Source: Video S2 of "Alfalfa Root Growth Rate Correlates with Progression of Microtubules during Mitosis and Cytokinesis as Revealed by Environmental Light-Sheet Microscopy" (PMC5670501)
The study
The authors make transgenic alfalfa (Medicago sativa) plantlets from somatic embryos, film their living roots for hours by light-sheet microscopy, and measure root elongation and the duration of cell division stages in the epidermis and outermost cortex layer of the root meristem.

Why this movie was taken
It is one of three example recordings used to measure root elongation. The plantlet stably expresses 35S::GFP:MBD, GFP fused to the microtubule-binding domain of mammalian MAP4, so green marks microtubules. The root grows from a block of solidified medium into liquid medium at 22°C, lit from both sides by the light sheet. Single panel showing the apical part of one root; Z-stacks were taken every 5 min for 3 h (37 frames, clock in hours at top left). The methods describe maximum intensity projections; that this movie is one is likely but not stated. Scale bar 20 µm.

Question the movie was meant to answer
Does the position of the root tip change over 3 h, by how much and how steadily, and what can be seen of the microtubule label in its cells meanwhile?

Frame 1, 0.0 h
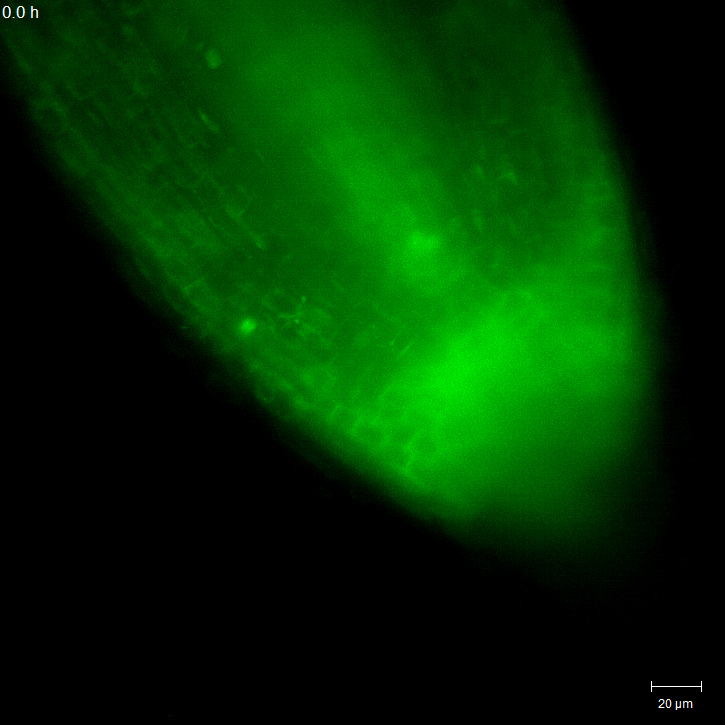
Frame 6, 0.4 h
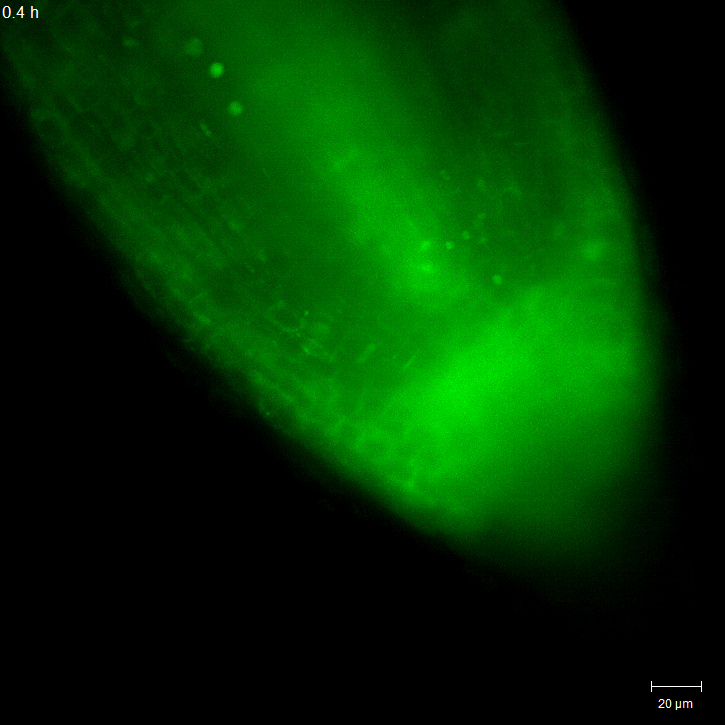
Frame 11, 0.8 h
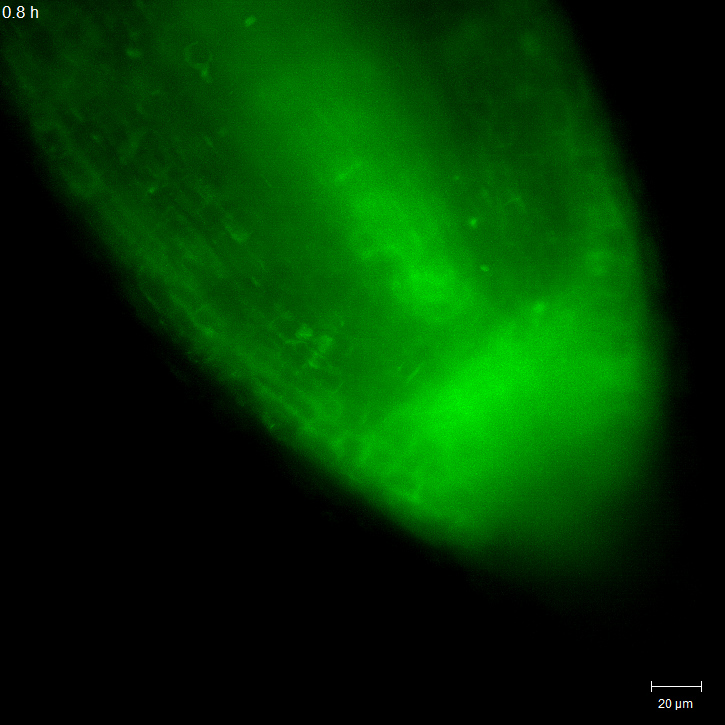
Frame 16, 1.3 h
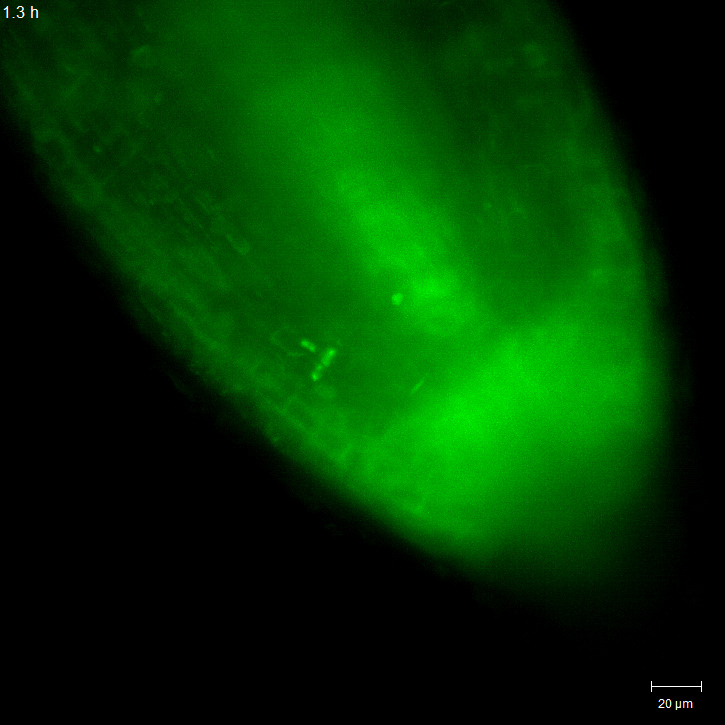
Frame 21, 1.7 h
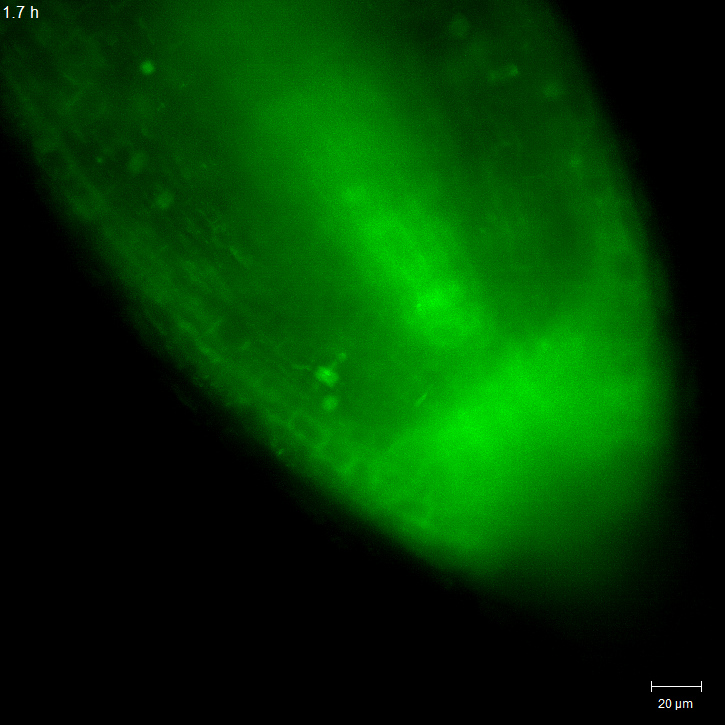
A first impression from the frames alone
A bar lasting over 2 h is followed within one frame by a full division-like sequence next to it. Seen: a thin bar across the file is carried tipward from 0.0 to 2.1 h, shortens and fades, and is absent at 2.2 h (frame 27), when a rounded body appears about 7 µm tipward. The notes stop at the compact body. In later frames it is compact and bright at 2.5 h, rounder at 2.6 h, then a faint short bar or arc at 2.7-2.8 h, then faint traces. Early frames (1-10) also show a second, fainter bar about 5 µm behind the first, which drops out by about 0.8-0.9 h and leaves one line. Known: a preprophase band narrows and disappears as the spindle forms. Inference: this may be a very long-lived band (over 2 h, start unseen) that narrowed from two lines to one. The offset is the weak point, since a spindle should sit in the band plane. An off-plane spindle, oblique projection or a neighbouring cell could explain it.

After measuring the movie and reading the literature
Two-hour microtubule bar, then division beside it
In one place in a living alfalfa root tip, a thin microtubule bar lasted over two hours and vanished as a spindle-like body appeared about 7 µm away, and the last remnants of that body then lay where the bar had been; one cell with a long-lived division mark is a possible reading that a flattened movie cannot prove.

Three decisive tests cannot be run on this movie: following the bar and the body in depth, a membrane marker, and a chromatin marker. Whether they share a cell is therefore untested. This is one event.

Plant cells usually mark the coming division wall with a preprophase band, a belt of cortical microtubules that disappears as the spindle forms. Here a thin bar is present in 26 of 26 frames, 125 min, fades over its last three or four frames, and is gone when a rounded body appears 7.0 µm tipward. One part of the first reading fails: a second line stays about 6 µm behind and fades, and the bar's width stays at 1.2-1.6 µm, so two lines did not narrow into one.

The new measurement is where the body goes. It stays 14-17.5 px from the bar line through frame 32; its remnant is at 6.0, 0.7 and -1.3 px in frames 33-35. In three other cells of this movie, with lines fitted on band frames only, phragmoplasts land within 0.7-3.7 px of the band line, 3 of 3. The final position thus fits a band. So do the same-interval swap of bar and body and the stage lengths.

The same control also speaks against it. In 3 of 3 control cells the spindle lies within 1.4 px of the band line; here it does not. The bar is thinner than the bands of cells C and D, about 2.4-4 µm. The body is elongated along the bar in 5 of 5 frames, and no anaphase along the file is seen, whereas 3 of 3 controls show one. Video 3 has two thin bars that persist without dividing, and 0 of 2 testable events there has a thin band of 125 min. An end wall with a longitudinal or oblique division, or two overlapping cells, together are slightly more likely than the band reading (42%). A tilted plate and a truly displaced spindle cannot be told apart in projection.

The paper, all eight figures viewed, plots no band stage beyond about 65 min, starts its clock at 2-4 µm width, measures only transverse divisions, and does not report this cell. The nearest paper opened has bands of up to 1 h in normal Arabidopsis and sometimes over 3 h in a katanin mutant. What remains is one possible long-lived thin band in one cell, cause unknown; the original z-stacks would decide.

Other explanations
(a) About 30%: the bar is label at an end wall or edge of the same cell, and the division is longitudinal or oblique, its plate reaching that wall. For: constant thin width; 2 persistent non-dividing bars in Video 3; body elongated along the bar in 5 of 5 frames; spindle off the bar line unlike 3 of 3 controls; 7 µm is a plausible half cell length (inference). Against: label at a shared wall should not vanish as one neighbour enters mitosis, and it fades like a band. Metaphase bodies in A, C and D also are often not file-elongated, so orientation alone is not decisive.
(b) About 22%: bar and body in different, overlapping cells. For: maximum projection likely, 7 µm offset, thin bar. Against: needs the same 5-min swap plus a remnant landing on the bar line by chance (roughly 1 in 10 for a window of about 17 px either side; my estimate).
(c) About 6%: bar leaving by depth shift, drift, splice or bleaching. Against: frame differences smooth, drift steady, nearby texture correlated through the transition, 0.90-0.96 in three of four windows but only about 0.55 in one.
Within the best reading, a tilted plate and a truly off-plane spindle later corrected cannot be separated. GFP-MBD may stabilise microtubules (established concern, not tested).

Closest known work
PMC5443160 (opened in passages) is nearest: Arabidopsis Col-0 bands narrow in up to 1 h; in the katanin mutant ktn1-2 sometimes over 3 h. Same: multi-hour bands exist. Differs: those are broad, slowly narrowing mutant bands. PMC5670501 (source, opened): same marker and root type, band stage at most about 65 min. PMC7296145 (opened in passages): light-sheet root divisions, ectopic longitudinal and oblique planes in katanin mutants; no long thin band in the passages read. PMC4410512 (opened in passages): band persists through prophase and goes at nuclear envelope breakdown. PMC13615675 (opened, search words gave no match). PMC9072379 (moss spindle motility) and PMC10291019 (maize phragmoplast guidance): listing only. What is left as new: one already thin bar of at least 125 min in a line with no stated mutation, with an offset body, if it is a band at all.

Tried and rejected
Two lines merging into one: rejected. Faint body before frame 27: none found from frame 21, none in aligned averages. First control for phragmoplasts landing on the band line was circular, because the tracks used late anchors; replaced by band-only fits. In a check the band position is a single band spot for A and C, so those offsets assume the spot marks the plane. Widths for cell A in a check unreliable, not used. First Video 3 look-back reached at most about 110 min and could not show a 125 min band; redone to frame 1. Unfiltered moments contaminated by background, replaced, though a check missed A22's two lobes, which are plain in checks. Raw gain view saturated. Automatic tracks only used to choose events. Control bands are not all short: C is visible at least 70 min (frames 1-15) and D about 50-60 min, so the paper's clock may understate visible band life. Searches found no matching case.

